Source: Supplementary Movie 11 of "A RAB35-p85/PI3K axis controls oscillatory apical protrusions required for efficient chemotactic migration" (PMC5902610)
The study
The authors change the level of RAB35 in cultured cells, mainly mouse embryonic fibroblasts (MEFs), and examine actin-rich protrusions and cell migration in several settings: flat surfaces, growth factor gradients, narrow tracks and 3D gels.

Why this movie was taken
It belongs to the one-dimensional migration assay, meant to mimic cells confined to single matrix fibres. MEFs are placed on fibronectin-coated lines 10 µm wide, printed on glass that is otherwise cell-repellent. Top panel (shCtrl): cells with a non-mammalian control shRNA. Bottom panel (shRab35): cells stably expressing an shRNA against Rab35. Imaging is phase contrast with a 10x objective; there is no fluorescent marker. The methods give one image every 5 min for 10 h, which fits the 121 frames and the printed clock (00:00 to 10:00, read as hours:minutes); the results text instead mentions 24 h. The length of the scale bar is not confirmed for this movie (100 µm in the matching figure).

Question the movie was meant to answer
How do control and Rab35-knockdown cells behave on a narrow adhesive line over time, and do they differ?

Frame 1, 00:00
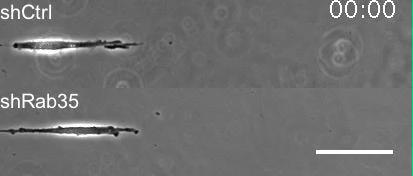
Each panel holds one fibroblast confined to a 10 µm fibronectin line. Its integrins can grip the line but not the repellent glass on either side, so adhesion and traction run along a single axis, much as on a matrix fibre. A fibroblast normally advances by polymerising actin at the front, anchoring new adhesions there, and using myosin II to pull the body forward and release the rear. RAB35 is a small GTPase known from other work to act in endocytic recycling and actin regulation, so its loss could alter protrusion, adhesion turnover or the choice of a front. The comparison tests which of these matters when only two directions are available.

Both cells have already spread and stretched into spindles. The control cell's thick body, bright-edged in phase contrast, probably holds the nucleus; one end is short and blunt, while the other sends a long, forked process toward the empty track. The knockdown cell is also elongated, with a thin process running out of view behind it and a shorter, knobbed tip facing the free track. Rab35 depletion has therefore not prevented attachment or elongation. The control's asymmetry hints at a front, but one still frame cannot show which way either cell is moving, or whether it is moving at all.

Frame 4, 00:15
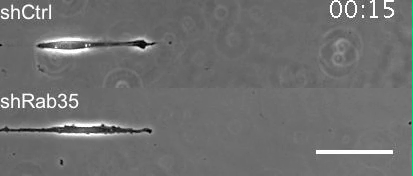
The control cell is already migrating, with its forked process as the front. Its blunt rear detaches and slides forward at each step, the body and its bright granules keep pace, and the tip advances less than the rear, so the cell shortens slightly. Rear release is therefore coupled to forward pull, probably through myosin II contraction and adhesion disassembly. The faint thread behind it may be a retraction fibre. The leading branches shift and then give way to one slender process with a dense, compact tip, perhaps as competing protrusions merge or one withdraws.

The knockdown cell also extends its tip toward the free track, mostly in the last ten minutes, but its thick body barely moves and its long tail still runs out of view. Small knobs along its flanks change from frame to frame, so its edge is active. Protrusion thus persists without Rab35, while body translocation lags; slower rear release is one possible reason, but one cell over 15 minutes cannot establish a defect.

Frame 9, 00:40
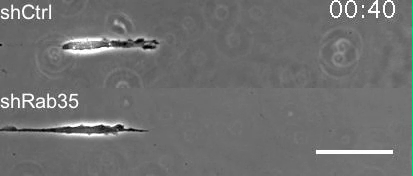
The control cell passes through a stretch-and-contract cycle. Its leading process first extends, reaching farthest at about 00:30, while the rear steps forward once and then holds. The process then becomes ragged and splits into short prongs. Over the last ten minutes it draws back almost to where it began, as the rear slides forward quickly and turns blunt. The cell shortens from both ends, yet its body has moved ahead. Myosin II contraction probably overcame adhesions at both ends, with the prongs perhaps newly competing protrusions or the folded remains of the old one.

The knockdown cell also extends its tip, by 00:20, then loses its terminal knob and withdraws to slightly behind its starting point. Its body creeps forward only slightly, forming a knobby shoulder at the base of the thin tip, and its tail still runs out of view. Failed protrusion is thus not unique to Rab35 depletion; the clearer difference so far is the control's rear release and body translocation.

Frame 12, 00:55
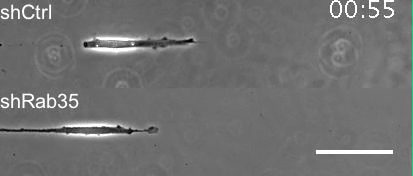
The control cell begins a second stretch-and-advance cycle in the same direction, so the earlier collapse did not cost it its polarity. Its ragged prongs resolve into a straighter process that shoots ahead by 00:45, then slows, ending in a tapered tip with a faint thread beyond it. The rear slides forward throughout and condenses into a dense knob, while the granules flanking the thick body travel with it. The fast protrusion probably reflects new actin assembly and adhesion at the front, and the steady rear movement continued contraction and release.

The knockdown cell also regrows its tip, but more slowly, and a small, paler swelling forms at the end by 00:55, perhaps a tiny lamellipodium or a ruffle. Its shoulder extends a little toward that tip, yet the thick body hardly moves and its tail remains stretched out of view; a swelling on that tail flattens or leaves view. Rab35 depletion thus still permits repeated protrusion, with little body translocation so far.

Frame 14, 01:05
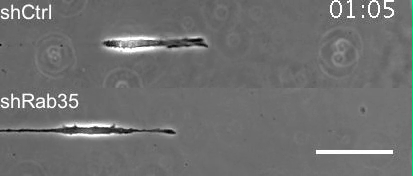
The control cell keeps its rear moving while its front pauses and reorganises. The rear slides forward by similar steps in both five-minute intervals, and its dense knob tapers by 01:05, perhaps as the last trailing adhesions let go. The tip barely advances at first but broadens, then moves ahead as two nearly parallel prongs. These may follow the two edges of the adhesive line, or be rival protrusions as before. Front and rear are thus coupled over the cycle rather than moving in lockstep, probably because contraction continues while new actin and adhesions build ahead.

The knockdown cell's swelling lengthens, then surges forward and narrows into a dense tip. That advance supports a small lamellipodium over a passing ruffle. The tip travels at least as far as the control's, yet the thick body stays put, its knobs still changing, and the tail remains stretched out of view. This cell is lengthening rather than migrating: protrusion works without being converted into body movement, possibly because its rear stays anchored or its front grips too weakly.

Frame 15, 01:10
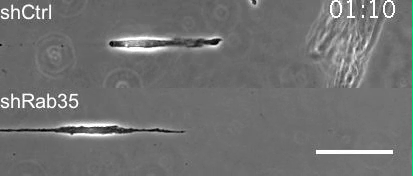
The control cell enters the fast-protrusion part of its cycle, its front gaining roughly twice as much ground as its rear, so it lengthens while still migrating. The two prongs give way to one process with a dense tip, which fits a single front winning, or the two merging, more than lasting growth along both edges of the line. The rear keeps sliding at about its earlier pace and condenses again into a compact knob, so contraction and release probably continue while actin assembly at the front speeds up. The large streaked object ahead appears too abruptly to be a migrating cell; it is probably drifting debris.

The knockdown cell also extends, but its dense tip thins to a fine point, with a slight thickening behind it where the former tip lay. The knobs along its upper flank flatten, perhaps as tension draws the cell taut. Its thick body stays in place and its tail remains stretched out of view, so this cell keeps lengthening without translocating.

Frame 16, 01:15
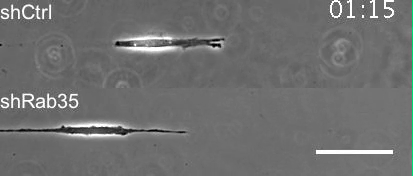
The control cell's front splits again while its rear catches up. The single dense tip opens into two nearly parallel prongs: a thin one that reaches slightly farther, and a shorter one ending in a dense knob. The rear slides forward by a little more than the front gains and its compact knob tapers, so contraction and release continue as protrusion slows. The return of the fork weakens my earlier reading that one front had won. The prongs probably alternate between merging and separating, perhaps because the adhesive line's two edges each guide a protrusion. The streaked object has vanished, as expected of drifting debris.

The knockdown cell's tip gains only a little, but its thick body now shifts slightly toward it, and knobs reappear at both shoulders. The earlier flattening was therefore transient. Some pull on the body is possible without Rab35, but the tail remains stretched out of view, so this may be redistribution of cytoplasm within an anchored cell more than migration.

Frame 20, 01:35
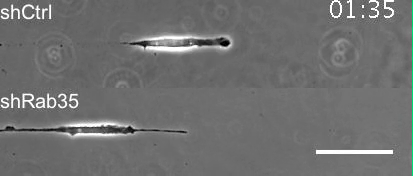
The control cell completes a second contraction and then protrudes again in the same direction. Its fork collapses by 01:20 and the front stays short until 01:30, yet the body granules keep moving forward. Myosin II contraction probably draws the body onto the front adhesions as the overextended prongs fail. The tip then broadens into a ragged wedge and, in the last five minutes, shoots past its 01:15 position as a single compact, rounded end. The rear no longer stays blunt: it narrows to a thin thread as the body leaves it behind, probably a retraction fibre held by lingering adhesions. Short side spikes near the rear may also be retraction remnants.

The knockdown cell's tip wavers without net gain, while its leading shoulder creeps toward it. This weakly strengthens the case for pull on the body, but the tail remains stretched out of view. A swelling appears along that tail, perhaps displaced cytoplasm or local membrane activity, so clear rear release is still missing.

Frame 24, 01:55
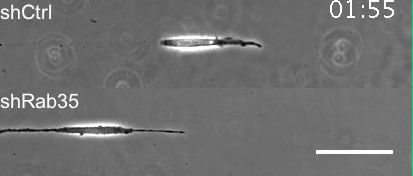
The control cell completes another cycle, and this time the sequence fits release of a lingering rear attachment. Its compact front surges until 01:45, while the thin trailing thread shortens slowly and the cell stretches. The thread then disappears by 01:50, leaving a blunt rear, probably because tension overcame its last adhesions. The front hardly gains afterwards. The granules flanking the thick body nevertheless keep advancing, slightly slower, so body movement does not wait for rear release. The rounded tip becomes a slender, bent process with short side prongs that shift and partly disappear, perhaps remnants of a broader protrusion or failed rival fronts.

The knockdown cell stalls: its tip withdraws slightly, its shoulder knobs smooth out, and its body stays in place, which weakens the earlier hint of pull on the body. The swelling on its long process moves away from the body and out of view. That process may therefore be a second active end rather than just an anchored tail, as I had assumed, but its hidden tip leaves this open.

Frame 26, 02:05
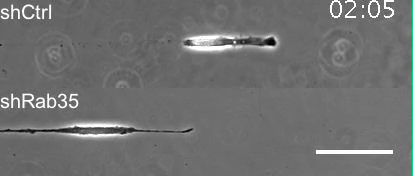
The control cell rebuilds a broad front and then pulls its rear after it. By 02:00 its slender, bent process has become a wider, paler extension ending in a dense knob, which flares by 02:05. Actin-driven protrusion has probably re-spread along the line, with ruffling or folding at the tip, so the earlier side prongs did not mark a failing front. The rear moves little at first, tapered and carrying short side spikes, then slides forward more than twice as far in the next five minutes as the spikes vanish and it turns blunt. Lingering attachments probably gave way under contraction. The front gains less, so the cell shortens while its granules keep advancing.

The knockdown cell's tip recovers slowly, thickening and then bending, but its body shifts barely more than its usual fluctuation. A swelling reappears on the opposite process, which still runs out of view; this fits continued activity on both sides of the body, without showing whether that hidden end is protruding.

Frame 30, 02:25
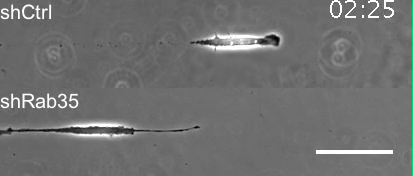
The control cell fails at its front but keeps moving its body. Its tip shoots out as a thin process by 02:10, then frays and draws back to about its starting point by 02:20, probably because contraction overcame weak new adhesions. Meanwhile the thick body and its granules advance into the shortening front, which then re-spreads as a broad, dense knob, perhaps a ruffling lamellipodium. The rear slides forward until 02:20, then reappears as a thin, beaded tail reaching farther back. This may be re-extension or a retraction fibre becoming visible as cytoplasm refills it. Fine side tufts hold roughly the same place on the track while the body passes, then shrink to short spikes, which suggests transient attachments beside the line more than protrusions carried with the cell.

The knockdown cell's tip creeps forward, bent sideways, perhaps along one edge of the line, while its body stays put. Swellings again shift away from the body along the opposite process, so the cell remains active but non-translocating.

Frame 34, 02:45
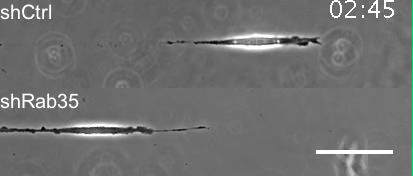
The control cell stretches from both ends while its body keeps migrating, a departure from its earlier rear-release cycles. The broad front knob narrows into a process that advances quickly until 02:35, then slows as it forks into unequal prongs. Meanwhile the tail lengthens backward until 02:40, thins into beads and stops. That supports re-extension or refilling of a retraction fibre over a simple lag at the rear, and its beading suggests a drawn-out, weakly filled strand. The thick body still moves forward, and once both flanking granules are clear, from 02:35, the trailing one gains nearly as much as the leading one. Most of the late stretch is therefore taken up by the tail and front rather than by the cell centre, as if the body is pulled along as a unit.

The knockdown cell's tip only creeps forward, but its knobbed shoulder advances markedly after 02:30, shortening the thin segment ahead. The thick body stays in place, and the opposite process also thickens and gains knobs. Cytoplasm or a membrane swelling is therefore probably spreading into both processes, rather than the body being pulled toward one front.

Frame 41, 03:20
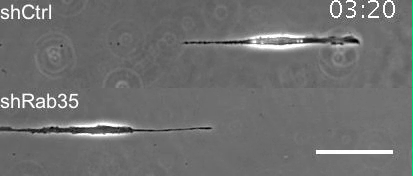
The control cell's body pulls ahead of its rear until tension apparently frees the tail. The fork becomes a single front by 02:50 in a quick advance, then gains little while its tip thickens, bends and frays. Granules at both ends of the body keep moving forward at similar rates, even though the rear tip holds until about 03:10 and the tail smooths into a longer, thinner strand. The body now covers ground at only about half its pace during the first two hours, which fits a held rear acting as a brake. The rear then slides forward without turning blunt, and the front speeds up again, ending in a dense, flared tip. Front adhesions probably bear the pull while lingering rear attachments yield gradually.

The knockdown cell gains nothing lasting. Its tip wavers in place and its knobbed shoulder thins and draws back from about 03:00, lengthening the thin segment. On the opposite process, a knob appears to move toward the body between 02:50 and 03:05, and the process thickens beside the body. The earlier shoulder advance was therefore transient, with cytoplasm or membrane swelling probably shifting back and forth between two anchored processes while the body stays put.

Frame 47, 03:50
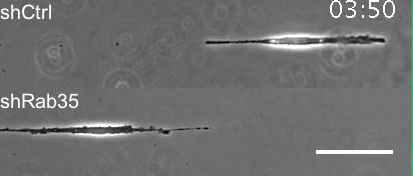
The control cell's front fails briefly, then rebuilds, without halting its migration. Its tip stalls, frays and draws back by 03:30, broadens into a wedge by 03:35, then passes its earlier reach, fastest in the last five minutes. The rear slides forward throughout, slowing after 03:40, and the body granules advance almost as far overall. Myosin II contraction probably keeps drawing the cell onto its remaining front adhesions while new actin assembly restores the leading edge. The tail stays a thin strand as it moves, so steady slipping or gradual adhesion turnover fits better than an abrupt release.

The knockdown cell's body stays put and its tip ends slightly withdrawn. From 03:40, a knobbed swelling leaves the shoulder and travels steadily along the thin process, about a third of a scale bar in ten minutes, while the far end becomes beaded. A knob on the opposite process now also moves outward, having come inward earlier, so simple one-way flow between the two processes no longer explains both. In growing neurites, actin waves leave the cell body and the tip draws back as they approach (PMC5741660); this swelling may be similar, though phase contrast cannot show its content. So far, it brings no tip advance.

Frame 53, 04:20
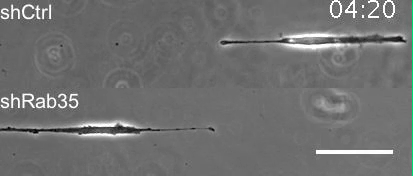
The control cell runs another contract-and-rebuild cycle, this time visibly squeezing and re-stretching its body. Its front frays and retracts by 04:00, yet the trailing body granule keeps advancing while the leading one barely moves until then, so the cell centre shortens. The front then re-spreads as a broad, flared tip, probably a ruffling lamellipodium, and surges in the last five minutes. Meanwhile the leading granule pulls ahead and the body lengthens again. Contraction probably drives the rear half while new front adhesions restore forward pull. The tail keeps sliding as a thin strand and ends in a rounded knob. A side spike seen from 04:10 holds its place on the track as the body passes, supporting transient lateral attachment.

The knockdown cell's travelling swelling flattens by about 04:00, before visibly reaching the tip. The tip later gains a small knob and advances slightly, but I cannot link the two. The thick body now shifts forward with both its front and back, mostly by 04:05, its first lasting gain in about three hours and roughly a third of the control body's. Some traction is therefore reaching the body, although the opposite process remains stretched out of view.

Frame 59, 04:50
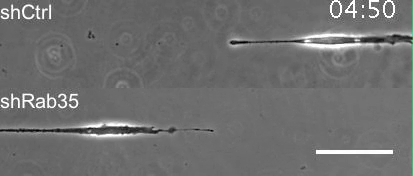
The control cell fails briefly at its front, then recovers and migrates until its leading edge leaves the field. By 04:25 the flared tip frays and draws back; from 04:30 it re-spreads as a broad wedge and passes out of view by 04:40. The body granules advance throughout. The leading granule moves faster once the front recovers, so the cell centre lengthens, probably because new front adhesions restore forward pull. The knobbed rear slides only about half as far, stretching the thin tail, so lingering adhesions probably slow it. The side spike disappears by 04:25, consistent with a short-lived attachment.

The knockdown cell's shoulder advances, mostly by 04:35, over a stationary tip, and by 04:50 a compact swelling sits ahead of it on the thin process, perhaps another outward-travelling wave. The opposite process meanwhile thins and loses its knobs, so cytoplasm shifting between the two sides may contribute after all. The thick body moves only slightly.

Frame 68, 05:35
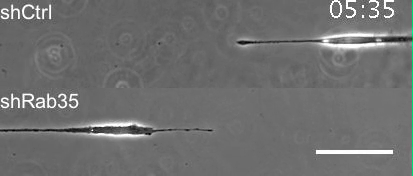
The control cell keeps migrating, but it now tows a rear that yields only slowly. Its body granules advance quickest early on: the trailing granule closes on the leading one by 05:00, then slows, while the leading one pulls ahead in uneven steps and the cell centre re-stretches. The knobbed rear creeps forward less than half as far, so the thin tail lengthens. Contraction and traction from the hidden front probably load rear adhesions that slip gradually, with no abrupt release so far. Fine side tufts come and go along the visible part of the front until about 05:20, then it smooths and narrows, perhaps as short-lived lateral contacts are lost under tension.

The knockdown cell translocates slowly without any gain at its tip. Its thick body moves forward by roughly a tenth of a scale bar, a little under half the control body's advance, while the tip holds and the shoulder falls back slightly. The body is thus being drawn onto a front that is already in place, probably by contraction, so the front can bear some pull. Its compact swelling has flattened by 05:00 without tip advance, which weakens the idea that such swellings feed protrusion. The thin process becomes beaded, and the opposite process stays stretched out of view.

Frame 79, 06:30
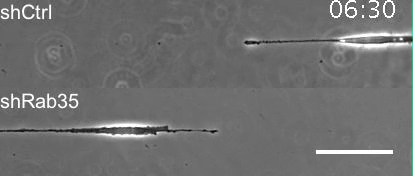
The control cell keeps migrating, with the two ends of its body taking turns. The trailing granule leads steadily until 06:00; the leading granule then jumps ahead by 06:10, stretching the cell centre, and stalls while the trailing one catches up, mostly in the last ten minutes. Traction from the hidden front probably pulls first, with contraction drawing up the back. The knobbed rear creeps less than half as far as the trailing granule, so the tail lengthens and becomes beaded, still without snapping free. A small swelling on the tail shifts rearward between 06:10 and 06:15 and flattens, so outward-moving swellings are not confined to the knockdown cell.

The knockdown cell's body moves forward again, both its front and back, by about a tenth of a scale bar and roughly half as far as the control's. It sends a knobbed swelling outward from its shoulder until 06:00, which soon flattens; another stands on the thin process by 06:15, and the shoulder itself surges from 06:25. The tip gains only slightly, with no swelling visibly reaching it, and the opposite process stays stretched out of view. Slow body traction on an existing front fits better than protrusion that fails to pull at all.

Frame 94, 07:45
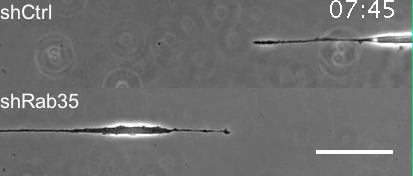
The control cell keeps pulling its body forward while its rear increasingly lags. The trailing granule advances by 06:40, almost pauses until 06:55, then moves steadily, while the rear gains less than a third as much ground, nearly stalling from 07:10 to 07:30 before a small slide. Traction from the hidden front and contraction probably load rear adhesions that yield slowly, so the tail lengthens without snapping. Its compact knob draws out into a longer, thicker end segment, which fits slow slippage under tension. A compact swelling forms on the tail close to the body and travels rearward between 06:55 and 07:00, then disappears, much like those on the knockdown cell.

The knockdown cell's shoulder surges along the thin process until 06:45-06:50, approaching a tip that dips slightly, and then falls back. The body creeps forward until about 07:00 and hardly afterwards, covering about a fifth of the control's distance. The tip thickens from 07:00 and advances mostly after 07:30, ending in a dense knob, its clearest gain in hours; local actin assembly and new adhesion probably drive this. The opposite process stays stretched. Both cells now tow a long process, yet the control's body moves much farther, so a long process behind does not by itself account for the difference.

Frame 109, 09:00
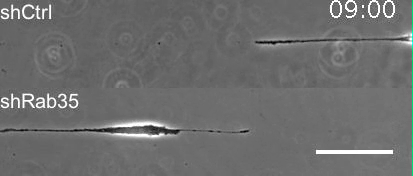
The control cell now migrates entirely at the expense of its tail: its rear hardly moves, while the trailing granule advances fastest until about 08:20, then at roughly half that pace, as the body leaves view. The earlier slow slippage has given way to near-complete anchorage. Traction from the hidden front probably still exceeds the rear's hold, and rising tail tension may cause the slowdown. The tail becomes straighter and its thick end segment longer, still without snapping. Side spikes on the body are gone by 08:10.

The knockdown cell makes its largest sustained protrusion in hours. Its tip gains until 07:55, falls back by 08:05, then advances again, with a marked gain between 08:35 and 08:50 before it holds. The thick body barely moves until about 08:50, then starts forward as its knobbed shoulder extends by 09:00. A thickening appears on the opposite process at 08:30, at the view's limit. Protrusion thus comes first here and body movement follows, as expected if a newly anchored front takes up the pull. The knockdown cell's rear end is still hidden, so whether it is anchored like the control's cannot be seen.

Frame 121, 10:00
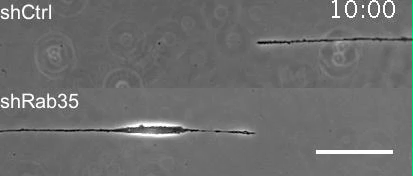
The knockdown cell now draws its thick body forward at its fastest pace since the first hour, with front and back moving together. It covers nearly a fifth of a scale bar in two steps, from 09:00 to 09:20 and again from 09:40. A dense extension from the shoulder runs far along the thin process by 09:10 before the body follows; the tip gains until about 09:30 and then holds. Contraction probably pulls the body onto this renewed front. The opposite process stays stretched out of view, and a round knob stands on it at 09:35 without travelling, flattening by 09:45. This Rab35-depleted cell therefore translocates, slowly and intermittently, rather than only lengthening.

The control's body leaves view by 09:20 while its rear wavers in place, so any further advance is hidden. A pale swelling on its tail moves rearward between 09:30 and 09:40, then flattens, away from the body like the swellings it carried earlier. Such travelling swellings are therefore not specific to Rab35 loss.

Overall, the control crosses the field while the knockdown keeps protruding with much less net progress. That fits inefficient coupling of protrusion to body movement, but one cell each cannot establish it.

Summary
A fibroblast on a narrow adhesive line moves by extending and anchoring a front, pulling its body onto it and releasing its rear. The control cell keeps one direction throughout. Until about 02:25 it runs stretch-and-contract cycles: its front repeatedly extends, frays and collapses (for example at 00:40, 01:20 and 02:20), yet its body keeps advancing, at about one scale-bar length per hour, and its rear mostly follows. After that a long tail forms, the rear slows until it is nearly anchored from about 07:45, and body speed halves, falling to about a third by 05:00-08:20. The front leaves view by 04:40 and the body by 09:20. Fine dots stay on the line it has vacated, perhaps membrane left by retraction fibres.

The Rab35-knockdown cell protrudes as well, gaining most in the first 70 minutes and again late, and sends knobby swellings along its processes. Its opposite process always stays stretched out of view. Its body moves intermittently: a little in the first hour, almost nothing until 03:50, then about a tenth of a scale bar per hour until 07:00, and fastest again after 08:50. In all it advances about a third of a scale-bar length by 04:50 and nearly a full one by 10:00.

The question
The movie answers partly. The two cells clearly differ: between 00:00 and 04:50 the control body travels more than three scale-bar lengths, roughly ten times as far as the knockdown body. The gap narrows to about threefold between 05:00 and 08:20, when both tow a long process, so part of the early contrast may reflect the control's short, rear-releasing form. Frames 00:00, 01:10, 02:25 and 04:50 show the difference best; 10:00 shows the knockdown cell's total shift. The knockdown cell can attach, elongate, protrude and translocate slowly, so its shortfall lies more in turning protrusion into body movement, with a persistent rear anchor a possible contributor. In the paper's suspended-nanofibre movie (Supplementary Movie 10), one control cell likewise crosses the field with a long beaded tail while one knockdown cell shifts far less. One cell per condition here cannot establish a Rab35 effect, and cropped cell ends, an unconfirmed scale and no molecular markers leave the cause open.

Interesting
1. The control cell switches from a short form with frequent rear release to a slower, long-tailed form, its tail exceeding two scale-bar lengths by 10:00. The switch and slowdown are clear, their cause is not; adhesion maturation or weaker rear contraction could explain them. Imaging paxillin and myosin II, with traction measurements or local ROCK inhibition, would test this.

2. Swellings travel outward along the knockdown cell's thin process (around 03:40, 05:55, 06:30 and 09:05), and others move rearward, also away from the body, on the control tail (06:10, 06:55 and 09:30). They are therefore not specific to Rab35 loss. They could be actin waves, membrane ruffles or moving cytoplasm. In neurites, actin waves make the approaching tip retract and, in one study, did not boost outgrowth (PMC5741660); the knockdown tip also dips slightly around 03:50 and 06:50. I am confident of the movement, but not of its content or its link to tip growth. Fast imaging of F-actin, membrane and a volume dye would separate these.

3. The control front collapses repeatedly without the cell reversing. Polarity may therefore be held by something longer-lived than the protrusion, such as a contractile rear or microtubule organisation. The persistence is clear in this cell, the mechanism a guess. Imaging Rac1 and RhoA biosensors while locally ablating the front would test it.

